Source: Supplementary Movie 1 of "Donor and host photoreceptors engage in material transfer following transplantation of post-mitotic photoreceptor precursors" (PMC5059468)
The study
The authors transplant young post-mitotic rod photoreceptor precursors from donor mice under the retina of adult mice, and examine how donor cells and host photoreceptors interact afterwards.

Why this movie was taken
To watch donor cells directly in living tissue rather than in fixed sections. GFP-positive precursors sorted from postnatal day 8 NrlGFP mice (green) were injected into the subretinal space of 12-week-old Prph2rd2/rd2 mice, whose photoreceptors lack outer segments. Three days later the retina was explanted, stained with Mitotracker Orange (red, labels both host and donor cells) and imaged by 2-photon microscopy at 37 °C. Single panel; image stacks were taken every 20 min, and the printed clock runs from 00:00 to 09:40 (hours:minutes). According to the caption, a white dashed line marks the presumptive outer limiting membrane (OLM), the boundary of the host photoreceptor cell layer; it is not evident in the first and last frames. Scale bar 10 µm.

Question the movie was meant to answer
What do the green donor cells do over time, in position, shape and signal, relative to the host retina?

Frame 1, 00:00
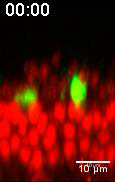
The donor cells are young rods that have left the cell cycle and switched on Nrl, so the Nrl-driven GFP marks them, while the host layer below is a stack of adult photoreceptor cell bodies. In a healthy retina, these cell bodies lie beneath the OLM, a belt of adherens junctions between photoreceptors and Müller glia, and the inner and outer segments project beyond it. Prph2rd2/rd2 hosts lack peripherin-2 and build no outer segments, so donor cells can sit close to the host inner segments.

The experiment tests whether donor rods cross the OLM and settle among host cells, or stay outside and perhaps pass GFP or other cytoplasmic material to host photoreceptors.

At the start, two GFP-positive bodies rest against the outer face of the host layer: a compact oval one about 5 by 9 µm, consistent with a rod cell body, and a smaller, dimmer one that may be only partly in this plane. Mitotracker fills three to four rows of tightly packed host cells; the faint profiles around the donors are probably host inner segments. No host cell is clearly GFP-positive. The mixed signal beneath each donor could be contact, an early process or axial blur, so neither entry nor transfer can be claimed yet.

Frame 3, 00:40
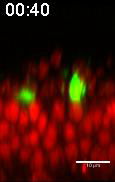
Both donor rods stay on the outer face of the host layer and remodel only slightly over these 40 minutes, with neither cell body moving inward. The larger donor develops a more tapered outer end, and a thin GFP-positive sliver becomes distinct along one flank from 00:20. This could be a small protrusion or membrane fold, probably actin-driven, but part of a neighbouring donor cell entering the plane would look similar. The smaller donor becomes slightly more compact.

The mixed signal beneath the larger donor shrinks mainly because Mitotracker dims in the host cell below; the GFP edge there fades over the same short distance as before. The smaller donor has a similar inward smear, so axial blur explains it better than an inward process. No host cell body gains clear GFP, so there is still no sign of transfer.

Mitotracker fades across the host rows, most strongly in the deeper ones, while the cells keep their arrangement. Bleaching or dye loss is the likely cause; falling mitochondrial potential in the explant is possible, but this signal alone cannot show it.

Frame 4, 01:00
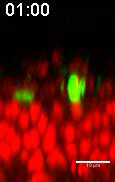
Both donor rods remain on the outer face of the host layer and only adjust their shape, so after an hour there is no cell-body entry. The larger donor loses its tapered outer end and becomes a blunter oval, so that taper was transient or an effect of the imaging plane. Its GFP-positive flank piece persists and broadens, which fits either a lasting protrusion or a closely apposed neighbouring donor cell. The smaller donor thins to a flatter, dimmer band while keeping its width of about 6 µm along the host surface. It therefore does not visibly spread onto the host cells, and part of the cell leaving the plane explains the change at least as well as settling.

Mitotracker rebounds throughout the host rows, most in the deeper ones, so the earlier fade was not mainly irreversible bleaching. Changed detection or depth sampling is likely; a real rise in mitochondrial potential or further dye uptake cannot be excluded. Even with these host cell bodies well outlined, none shows clear GFP.

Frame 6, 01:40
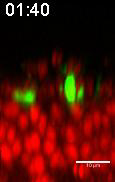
Both donor rods are still reshaping outside the host layer, and neither cell body has moved inward. The smaller donor's GFP gathers progressively into a rounder, brighter body at one end of its former band, leaving a dimmer lobe beside it. This could be a cell body rounding up with a short lateral process, or two adjacent donor cells, one coming into the plane. Either way, it weakens the earlier idea of steady flattening onto the host.

The larger donor becomes slimmer, with its inner and outer ends at nearly the same depth. A dark gap opens between it and the flank piece, which now looks more like a separate donor cell or fragment than a fold, although a link outside this plane remains possible. Faint GFP tapers from its inner end beside the underlying host cell; this may be a short process or axial blur.

Mitotracker dims again across the host rows without cell rearrangement, so its rise and fall still cannot be read as metabolic change. No host cell body is clearly GFP-positive.

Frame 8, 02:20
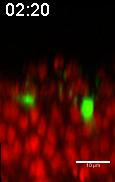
The larger donor rod makes the first apparent inward step of the movie. Between 01:40 and 02:00 its GFP-positive body is replaced by a shorter, slightly broader one about 6 µm away, displaced both sideways and about 4.5 µm toward the host layer; by 02:20 this has moved only about 1.5 µm more, mostly sideways. Neighbouring host cells shift by about 0.2 µm during the step, so tissue drift cannot explain it. The rod now sits level with the outermost host cell bodies, with one beside it and another beneath. A quick step followed by a near pause fits translocation of the cell body or passive displacement. Substitution would look the same: the flank piece lay between the old and new positions, so it could be a neighbouring donor that came fully into the plane as the first one left. Crossing of the OLM is not established.

The flank piece is no longer seen at its old site. It may have been a leading process or the arriving cell itself; a sliver on the far side of the body brightens at 02:00 and fades by 02:20, and could be a remnant. Faint GFP between the vacated site and the rod at 02:20 could be a trailing process or a donor fragment, but the sliver on the other side of the old site was already there before the step.

The smaller donor stays outside and loses most of its lateral lobe. No host cell body is clearly GFP-positive; the mixed signal beneath the larger donor may be overlap.

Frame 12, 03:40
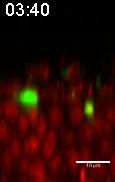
The two donor rods now change in opposite ways, and neither cell body goes deeper. The rod that stepped inward holds its level beside the outermost host cell bodies but shrinks to about 3 by 5 µm. It slims gradually until 03:00, then loses much of its GFP signal by 03:20, leaving less than half of its 02:20 total by 03:40. From 03:20 a compact Mitotracker signal appears in its core and brightens about twofold, while the host dims. Simple GFP loss would not add this signal. The cell may be shrinking and concentrating dye as it leaks GFP, as a damaged cell could, or the plane may be passing into a different part of it or onto another, dye-rich cell. The signal cannot be read as mitochondria alone: rod mitochondria lie mostly in the inner segments (PMC7355040), yet this dye fills whole host cell bodies here. The inward step has not become sustained migration.

The other donor, still on the outer face, enlarges and brightens to about 5 µm across. Its lateral lobe re-extends by 03:20 and is largely gone by 03:40, consistent with a transient protrusion. Opposite GFP trends exclude a uniform detection change, but a slight tilt of the tissue could contribute. Host cells beside the fading rod gain no clear GFP, so its loss is not matched by visible transfer.

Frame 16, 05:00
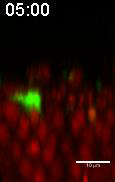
The two donor rods continue to diverge: one extends processes on the outer face of the host layer, while the other loses GFP without going deeper. The outer donor sends a lateral GFP-positive extension from 04:00. By 05:00 it is a tapered process about 3–4 µm long, consistent with actin-driven probing along the host surface. It arises where the earlier lobe came and went, supporting repeated protrusion over a passing neighbour. A short point also forms at the body's inner corner, but the cell body stays outside. The mixed tint on the host cell directly below is probably axial blur.

The inner donor's GFP declines steadily while its Mitotracker signal holds or rises slightly against a fading host, leaving a narrow, mostly Mitotracker-positive profile by 05:00. The two signals share nearly the same centre as one replaces the other, which favours a single compact cell losing GFP over an unrelated host cell. Leakage or degradation in a damaged, condensed rod fits; a tightly apposed host cell entering the plane is not excluded. The other donor stays bright, so general GFP bleaching is unlikely, and no neighbouring host cell visibly gains GFP. Both bodies' small shifts mostly follow tissue drift, so neither shows renewed migration.

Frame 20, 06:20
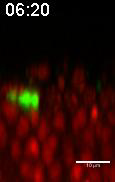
The outer donor rod keeps remodelling on the host surface without moving inward, while the rod that stepped inward loses its last clear GFP. The outer donor's GFP-positive body broadens to about 6 µm, and from 05:20 a shallow cleft divides it into two lobes, clearest at 06:20. Division is unlikely in post-mitotic rods; two closely apposed donor cells, or one indented cell, fit better. Its inner point withdraws. The lateral process fluctuates, then becomes a dim bead about 2 µm across, almost separated from the body. A thinning neck with a swollen tip is plausible, but a detached fragment or separate donor cell is possible.

The inner profile is left with Mitotracker alone by about 06:00; this brightens by 06:20 beyond the modest host rebound. It keeps the donor's place, but retained dye does not show that the cell is healthy: chloromethyl dyes of this family bind protein thiols (PMC10917768), so a damaged cell can stay labelled. A host cell replacing the donor in the plane would look similar. No neighbouring host cell gains clear GFP, and the tint below the outer donor remains confined to the contact zone.

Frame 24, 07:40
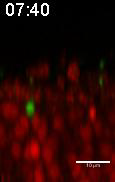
The donor material on the host surface rearranges rapidly, and one small GFP-positive body ends up deeper. By 06:40 the two lobes are replaced by two separate bodies: a large, bright one where the dim bead lay, and a smaller one near the former pair, about 1 µm deeper. Either the larger lobe jumped about 3.5 µm sideways, or the bead was part of another donor cell that came into the plane as the lobe left it. Both favour closely apposed donor cells over one indented cell. By 07:00 a single tilted body, perhaps both cells pressed together, lies about 4 µm inward and sideways from the large one. By 07:20 its outer part is almost gone, more likely by leaving the plane than by losing GFP so abruptly.

The remaining oval, about 3 by 5 µm, sits roughly 2–2.5 µm deeper than the former pair, while the host hardly shifts. It is level with a neighbouring outermost host cell body. A faint inward point at 07:00–07:20 is no longer than the smear beneath earlier donors, so it is weak evidence for a process. Wedging between host cells is possible, but so is a deeper-lying donor coming into view; either way the body stalls and dims, and OLM crossing remains unproven.

Separate GFP slivers farther along the surface become two beads, perhaps donor processes or fragments. No host cell body clearly gains GFP.

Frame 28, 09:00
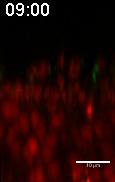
The small donor body that had come to lie among the outermost host cell bodies loses its GFP in place and advances no further. Its signal drops sharply by 08:00, is only a trace by 08:20 and is gone by 08:40, with no deeper GFP-positive body replacing it. Neighbouring host cells remain recognisable, so a large change of plane is unlikely; the donor probably slid sideways out of the section or lost GFP through membrane damage. Unlike the earlier inner donor, it leaves no distinct Mitotracker-positive profile, which fits either explanation. Its apparent wedging therefore does not become lasting integration in this section, and adjacent host cells gain no clear GFP, though weak transfer could go undetected.

The two surface beads dim, then reappear as slivers, and by 09:00 form a kinked strand about 5–6 µm long. A thin donor process moving through the plane now seems likelier than separate fragments. Mitotracker dims across most host cells without rearrangement, as before.

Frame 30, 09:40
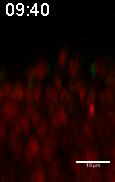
The last GFP-positive donor material separates into pieces on the host surface, with no sign of entry. By 09:20 the kinked strand is two pieces: the outer stays put and dims, while a brighter sliver lies about 3 µm to the side and slightly deeper, still outside the host cell bodies. By 09:40 that sliver is only a trace, and the faint outer piece remains. This weakens my reading of a single process; fragmentation, or separate processes crossing the plane, fits at least as well.

One Mitotracker-positive profile projecting outward shrinks at 09:20 and is broad and bright again by 09:40, while deeper rows dim. A similar profile was already there before donor GFP was lost, so it is probably a host inner segment drifting through the plane rather than a donor stripped of GFP.

Over nearly ten hours, donor rods probe, shift and lose GFP near the host surface, but none becomes stably integrated in this section. No host cell clearly gains GFP. Other transplantation work shows that host photoreceptors acquire donor proteins by cytoplasmic transfer (PMC5141374); this movie shows limited, stalled displacement at most and does not capture transfer.

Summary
Post-mitotic donor rods, marked by Nrl-driven GFP, lie against adult host photoreceptors that lack outer segments. To join them, a rod must pass the OLM, the junctional belt between photoreceptors and Müller glia. At 00:00 two GFP-positive bodies sit on the outer face of the host layer, and for 100 minutes they only reshape. Between 01:40 and 02:00 one appears to move about 6 µm sideways and inward, to the level of the outermost host cell bodies. It then stalls, loses most of its GFP by 03:40 and the rest by about 06:00, while a compact Mitotracker-positive profile brightens in its place. The other donor stays outside, extending and withdrawing processes, until two separate bodies are seen at 06:40. One soon disappears; the other sits among the outermost host cell bodies by 07:20, stalls and loses its GFP by 08:40. Only faint GFP remains near the surface at 09:40. Host cells keep their general arrangement while Mitotracker fluctuates and ends dim.

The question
Partly. Donor rods reshape repeatedly (00:00–01:40, 04:00–06:20) and make brief apparent inward shifts (01:40–02:20, 06:20–07:20), reaching only the outermost host cell bodies. No GFP-positive body goes deeper, and both main donors lose their signal (03:00–06:00, 07:40–08:40). The movie therefore shows limited, stalled displacement, without demonstrating OLM crossing or stable integration. I could not use the OLM line to judge crossing, and cells can leave the section or replace one another in it. No host cell body clearly gains GFP in any frame, so transfer is not seen; weak or slower transfer remains possible. Transfer of donor proteins to host photoreceptors is known from other work (PMC5141374).

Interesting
First, where the inward-moving donor lost GFP, a compact Mitotracker-positive profile appears in its core at 03:20, roughly doubles while the host dims, and is still bright at 09:40. Its GFP and Mitotracker share nearly the same centre, so it may be one damaged, condensing rod that leaks GFP but keeps bound dye; a closely apposed host cell could also have replaced it in the plane. The dye does not show that the mitochondria are still polarised. Confidence is low. A nuclear donor tag plus a membrane-integrity dye, tracked through full stacks, would separate these.

Second, apparent inward movement comes in steps of about 4–6 µm within 20 minutes, followed by stalling. The first, about 0.3 µm per minute, is at the lower end of the rapid nuclear movements of developing rods, but those are dynein-driven and outward, and rod nuclei become stationary by P10 (PMC8356022). Passive displacement, or one donor replacing another in the plane, is therefore a serious alternative to active migration. The OLM, a known barrier to transplanted cells (PMC2394572), could explain the stalls. I am moderately sure of the changes in position, less that each is one moving cell. Imaging full stacks every minute with individually coloured donors and labelled OLM junctions would test it.

Third, thin GFP-positive slivers lie among the presumed host inner segments from 00:00; one stays beside the larger donor's original site until 03:20, long after that body has gone, while others shift (02:00, 07:40, 09:20). They could be donor processes, and so possible contact or exchange sites, or debris. Confidence is low. Membrane-tagged donors in colour-tagged hosts, with correlative electron microscopy, would identify them.

